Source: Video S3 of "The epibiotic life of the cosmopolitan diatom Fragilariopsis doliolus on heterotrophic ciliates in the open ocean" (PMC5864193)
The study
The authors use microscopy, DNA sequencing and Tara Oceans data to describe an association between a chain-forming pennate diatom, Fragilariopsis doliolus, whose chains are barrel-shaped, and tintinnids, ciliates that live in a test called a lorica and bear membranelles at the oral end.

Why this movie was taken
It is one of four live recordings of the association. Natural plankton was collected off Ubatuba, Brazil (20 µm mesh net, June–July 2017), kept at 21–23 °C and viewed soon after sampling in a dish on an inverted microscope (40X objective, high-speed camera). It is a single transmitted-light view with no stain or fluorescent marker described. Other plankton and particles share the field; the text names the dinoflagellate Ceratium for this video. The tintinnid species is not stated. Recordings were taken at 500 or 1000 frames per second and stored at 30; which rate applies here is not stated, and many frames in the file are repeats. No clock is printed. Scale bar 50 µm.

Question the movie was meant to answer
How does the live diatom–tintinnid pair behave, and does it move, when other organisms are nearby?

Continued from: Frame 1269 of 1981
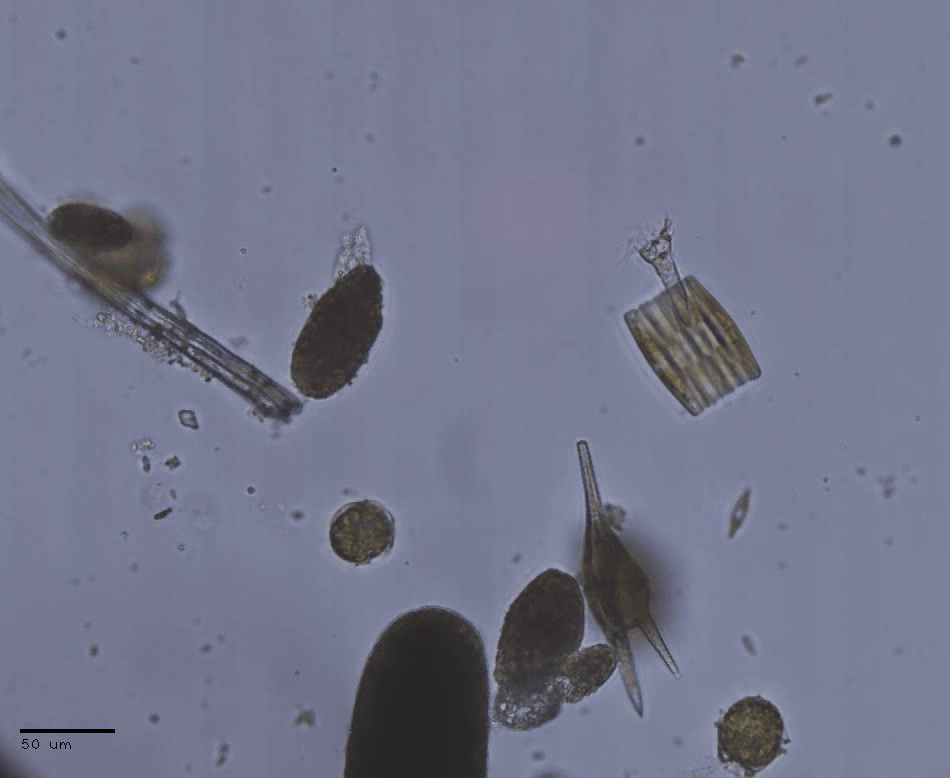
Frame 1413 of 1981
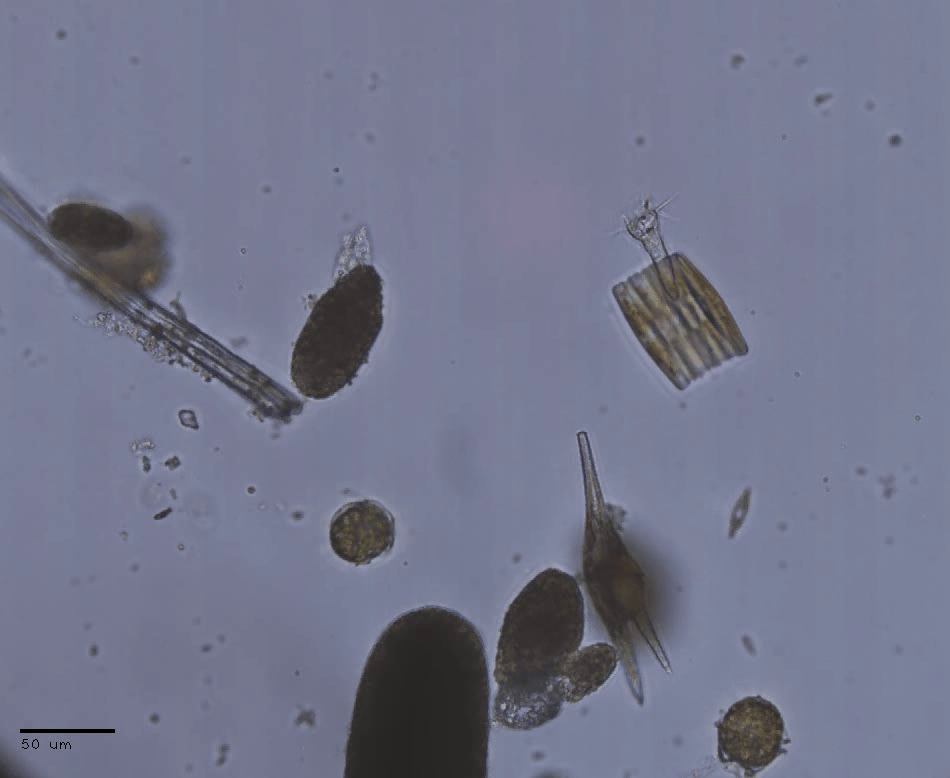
The tintinnid has resumed oral-end-first swimming, this time past the *Ceratium* instead of at it. The pivot fades after about 5° more, and the pair then accelerates along its own axis, covering about 14 µm, mostly in the second half, while the axis swings back those few degrees. Net thrust from the membranelles is probably directed forward again and evening out around the crown, which goes from bunched to widely splayed around a still-extended cell body.

This adds the missing last step of a back, turn and go sequence like *Paramecium*'s avoiding reaction, where forward beating returns as intracellular calcium falls. One sequence cannot rule out spontaneous reorientation, and calcium is not seen here.

The *F. doliolus* chain follows rigidly, and its nearly unchanged plastid pattern suggests little rolling.

The *Ceratium* creeps about 5 µm, horn leading, its shorter posterior horn swinging inward as it rolls. Its advance offsets most of the pair's, so their gap hardly changes; this similar heading need not mean pursuit.

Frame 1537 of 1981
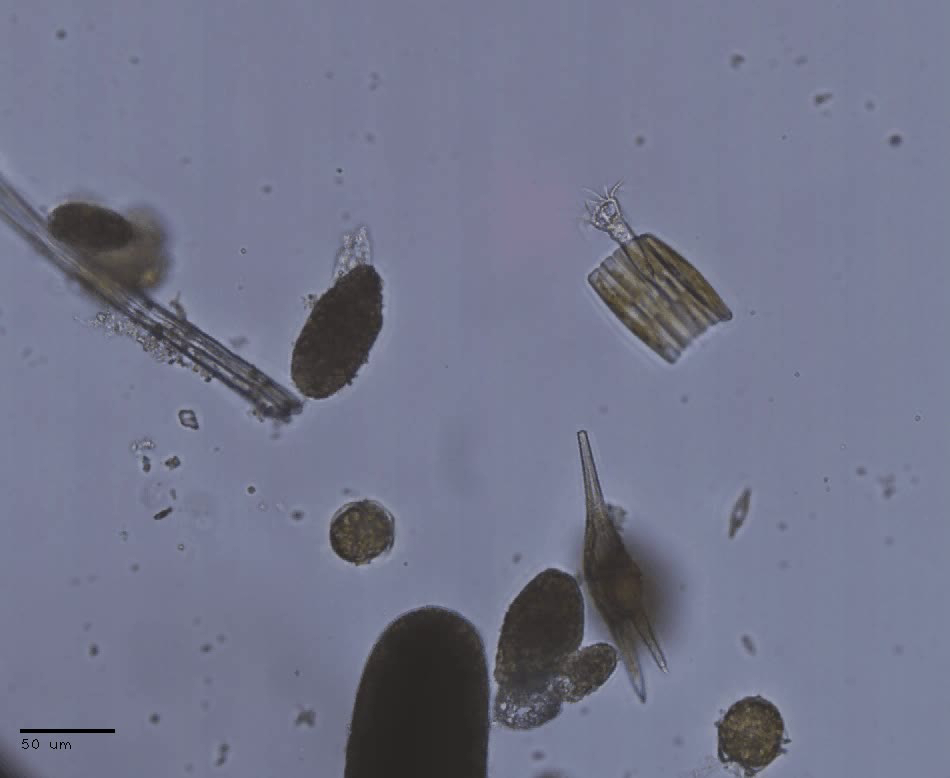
The tintinnid has settled into steady forward cruising, towing its diatom load past the *Ceratium* along a gently curving path. The pair advances about 16 µm at an even pace, following its axis, which swings roughly 10° back toward the *Ceratium*'s side, opposite to the big escape pivot. The membranelles, passing from splayed to more upright and curled, probably give forward thrust with a slight bias around the crown.

The tintinnid's body shifts toward one flank of the barrel, and the *F. doliolus* chain begins to look slightly narrower and shorter, with its rims curving again. This suggests that the pair has begun to roll and tilt in depth, after little rolling through the earlier encounters. Ciliates commonly swim in helices, and a curving, rolling path with the body off-centre in its load would fit one, though this stretch is too short to show a full turn.

The *Ceratium* barely moves apart from a slight inward shift of its shorter posterior horn, and the gap widens by a few micrometres. The similar headings seen before were therefore not sustained, which further weakens pursuit. With no obstacle ahead, the host neither reverses nor withdraws.

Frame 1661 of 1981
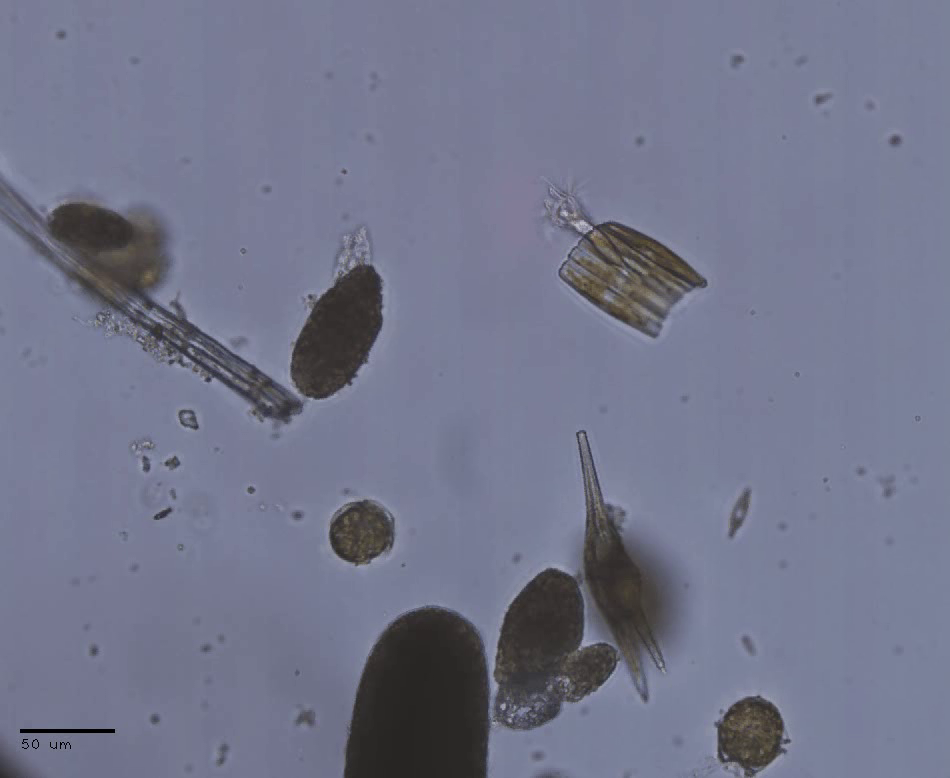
The tintinnid keeps cruising oral end first and draws its diatom load along a smooth arc instead of a straight path. The pair covers about 18 µm at an even, slightly faster pace than before, while its axis swings another 10–13° in the same sense as in the last interval. At this size there is almost no coasting, so the membranelles must be pushing continuously, probably a little harder on one side of the crown; they remain spread, changing from curled to finely splayed.

The path is not confined to the plane of view. The *F. doliolus* chain's projected length drops by about 5% and its width shrinks too, its two rims curve the same way, and one flank turns darker and more edge-on. The pair is therefore tilting in depth and rolling while it turns. A helix stays possible; a steady lopsided thrust, or drag from an off-centre load, would also bend the path one way.

The *Ceratium* hardly moves, and the gap widens by roughly 5 µm. The curve bends toward its side without pointing the oral end at it, giving no sign of renewed approach or avoidance.

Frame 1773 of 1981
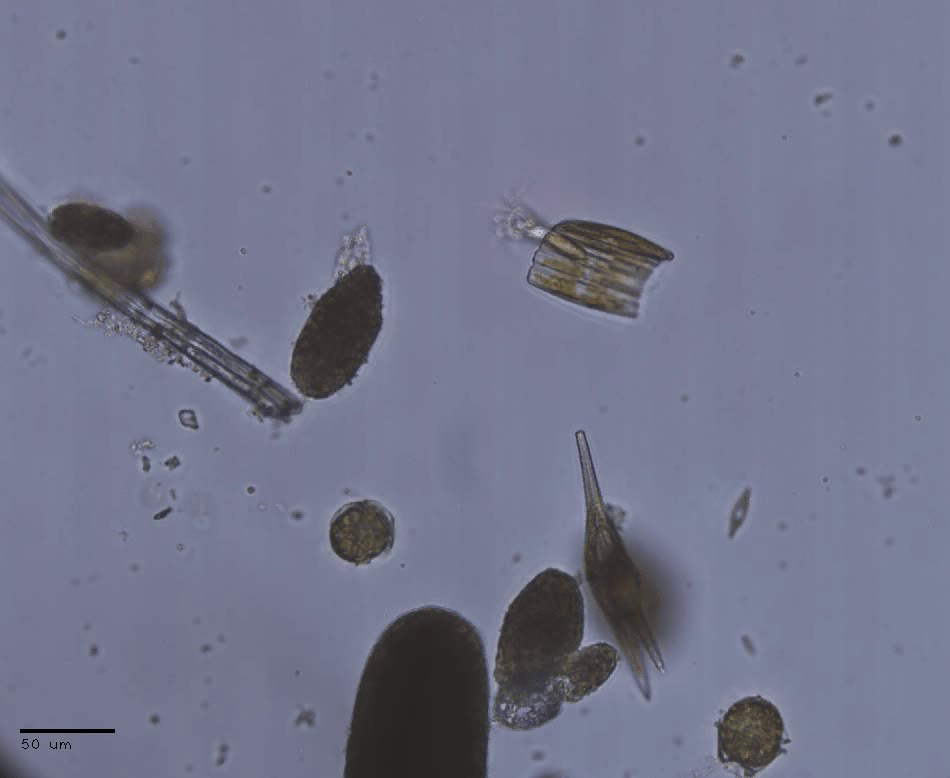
The tintinnid continues its curving, oral-end-first cruise and speeds up with its diatom load. The pair covers about 18 µm, roughly 60% of it in the second half, while its axis swings another 15° or so in the same sense as in the two preceding intervals. With almost no coasting at this size, the gain probably reflects stronger or better-aligned membranelle thrust. The crown alternates between curled and spread postures around an extended cell, but beat rate is not resolved.

The cell body emerges near the outer flank of the turning *F. doliolus* barrel. A forward pull applied there would rotate the load in the observed direction, which supports off-centre towing, although uneven beating around the crown could do the same. That flank continues to turn edge-on and the tapering body or lorica beside it comes into sharper focus, so the pair is still rolling slowly; a helix remains unproven.

The *Ceratium* is almost still, and its gap to the barrel stays near 65 µm. The host is curving past its horn rather than approaching it, with no new reversal or withdrawal.

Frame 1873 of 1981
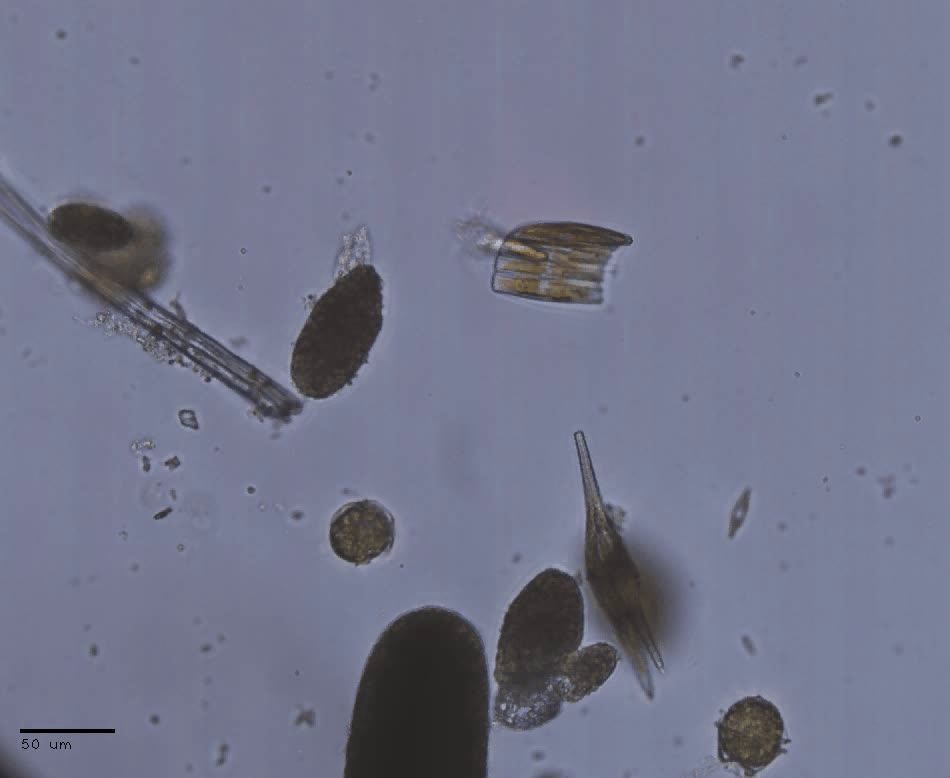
The tintinnid keeps pulling its diatom load oral end first, a little faster than before, along the same gentle arc. The pair covers about 20 µm at a nearly even pace, while its axis swings roughly 11–13° in the same sense as in the last intervals. Forward membranelle thrust is therefore probably sustained with a similar or slightly weaker turning bias.

Rolling is now obvious. The *F. doliolus* chain's projected width drops from about 48 to 45 µm, one flank is seen almost edge-on as a dark sickle, and the tapering body or lorica lies further in from that flank, oblique to the chain's axis. If the pull is now less off-centre in this view, any flattening of the path would fit off-centre towing, though tilt in depth and changed beating could do the same. The membranelles blur while the chain stays sharp, so the crown is probably tipped out of the focal plane.

The *Ceratium* is almost still and the barrel passes about 65–70 µm from its horn. The host, its crown still outside the barrel, now heads toward a dark oval body roughly 45 µm away without slowing or withdrawing.

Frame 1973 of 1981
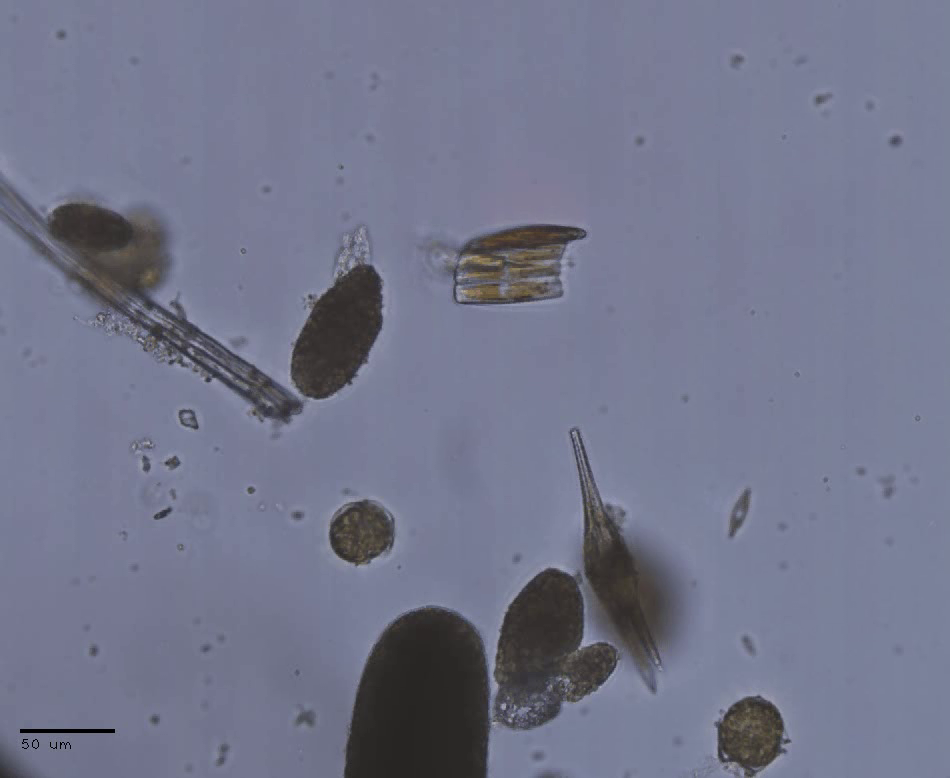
The tintinnid is still swimming as it has since its escape, towing its diatom load oral end first. The pair covers about 22 µm at an even pace while its axis swings about 11° in the same sense as before, so membranelle thrust is steady and its turning bias hardly changed. The crown changes from feathery to rounded, but is too blurred to show strokes.

The pair keeps rolling: the chain's projected width falls to about 40 µm, from just over 50 µm before the cruise, with one flank edge-on and the other nearly face-on. A closed round barrel would keep its width as it rolled, so the *F. doliolus* chain is probably an open arch or a flattened barrel around its host. The tapering body or lorica moves further in from the flank without a clear change in the curve, which weakens off-centre towing as the cause of the turn.

The crown closes to about 25 µm from the dark oval body without slowing, so there is no sign yet of detection at a distance; the earlier retreats near the horn began only with near contact. The crown sits closer to the rim in this view, which tilt explains as well as slight shortening would. The *Ceratium* creeps 2–4 µm, its posterior horns overlapping more as it rolls, without following. The pair moves independently, with the ciliate probably the only motor.

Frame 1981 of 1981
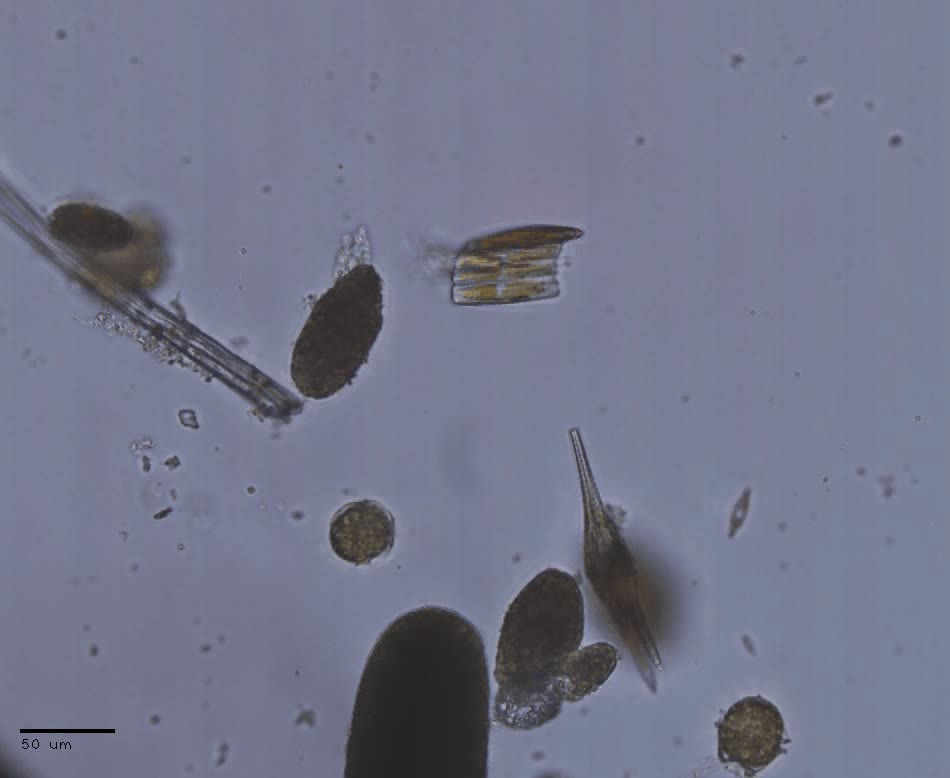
The tintinnid is still towing its diatom load oral end first when the recording stops. The pair gains only about 2 µm in this very short interval, which matches the preceding pace, with almost no turn. Its crown passes from a rounded curl to a looser splay within these few frames, so the membranelles are still beating and probably supplying steady forward thrust, though stroke direction stays unresolved.

The *F. doliolus* chain moves as one rigid unit, and its plastid pattern shifts slightly, which fits continued slow rolling. The *Ceratium* and debris do not visibly move, so bulk flow is not carrying the pair.

The faint outer membranelles now lie within roughly 20 µm of the dark oval body, without slowing, reversal or withdrawal. The movie ends before any contact, so it cannot test whether an inert obstacle would trigger the same back-and-turn seen near the *Ceratium*. Overall, the pair swims, reverses and steers intact, with the ciliate as the probable motor; benefit to either partner remains unshown.

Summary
A tintinnid ciliate probably powers this pair, its beating membranelles hauling a rigid *F. doliolus* chain that shows no motility of its own. Times are frame numbers; at 500–1000 frames per second the movie spans at most about 4 s, less if repeats inflate the count.

The pair first backed up (1–153), then turned and cruised oral end first (153–553), speeding up and tilting in depth, until the barrel rim met or overlapped the *Ceratium* horn. It reversed abruptly near 575 and kept backing to 797. A pivot then brought the membranelles to the horn. Near 920 the horn tip kicked about 2 µm away as the pair began a faster retreat. Backing slowed and turned the crown away (1021), leading into a roughly 70° pivot (1269). Forward swimming resumed by 1413 and continued along an arc to the end, where the crown neared a dark oval body. The pair rolled little until about 1413; after that the chain's projected width fell from about 52 to 40 µm. The crown stayed outside the barrel and the chain intact throughout. The *Ceratium* advanced about 30 µm while rolling, with no sign of pursuit.

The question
The movie answers this partly. It shows clearly that the pair moves as one unit: backward (1–153, 577–849, 921–1021), turning (849–921, 1021–1269) and forward (361–573, 1413–1981). Nearby debris stays put, so bulk flow is an unlikely cause, and the ciliate is the probable motor, although strokes are unresolved.

Behaviour near neighbours is suggestive. Two retreats followed near contact with the *Ceratium*, and a turn then took the pair past it, resembling avoidance. In the companion Video S4 a pair likewise backs off and turns away as its rim comes up to a large disc, while in Video S1 a pair with open water around it turns without reversing. But contact is unproven in projection, and the first backing bout here (1–153) had no close neighbour. *Paramecium* also reverses spontaneously (PMC10206458). The movie shows no feeding, does not resolve true speed, and cannot reveal benefit to either partner.

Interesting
First, the tintinnid reversed after near contact at either the chain rim or the crown, and at the second reversal the horn was pushed away in the same few frames. A membranelle may have shoved it, or a reversed stroke thrown water at it. I am confident of the timing and of the horn's movement, but not of the cause. Touching rim, crown and a no-contact control with a micropipette, with tracer particles in the water and with and without lowered external calcium, would test this.

Second, the late path curves one way (1537–1981) while the pair rolls and tilts. The narrowing chain and its same-way curved rims suggest an open arch or flattened barrel, not a closed round one. Part of a helix, off-centre attachment or uneven beating could each bend the path. The curve and the roll are clear; the cause is a guess. Three-dimensional tracking and flow imaging of tintinnids with and without chains would separate load effects from uneven beating.

Third, the tintinnid reversed without withdrawing, even during the close encounters. The stimulus may have been weak, or the barrel may shield the body or restrict contraction. I am sure the crown was never seen inside the barrel, though late tilt would hide a slight shortening. Graded mechanical stimuli to bare and diatom-bearing individuals would compare withdrawal thresholds.

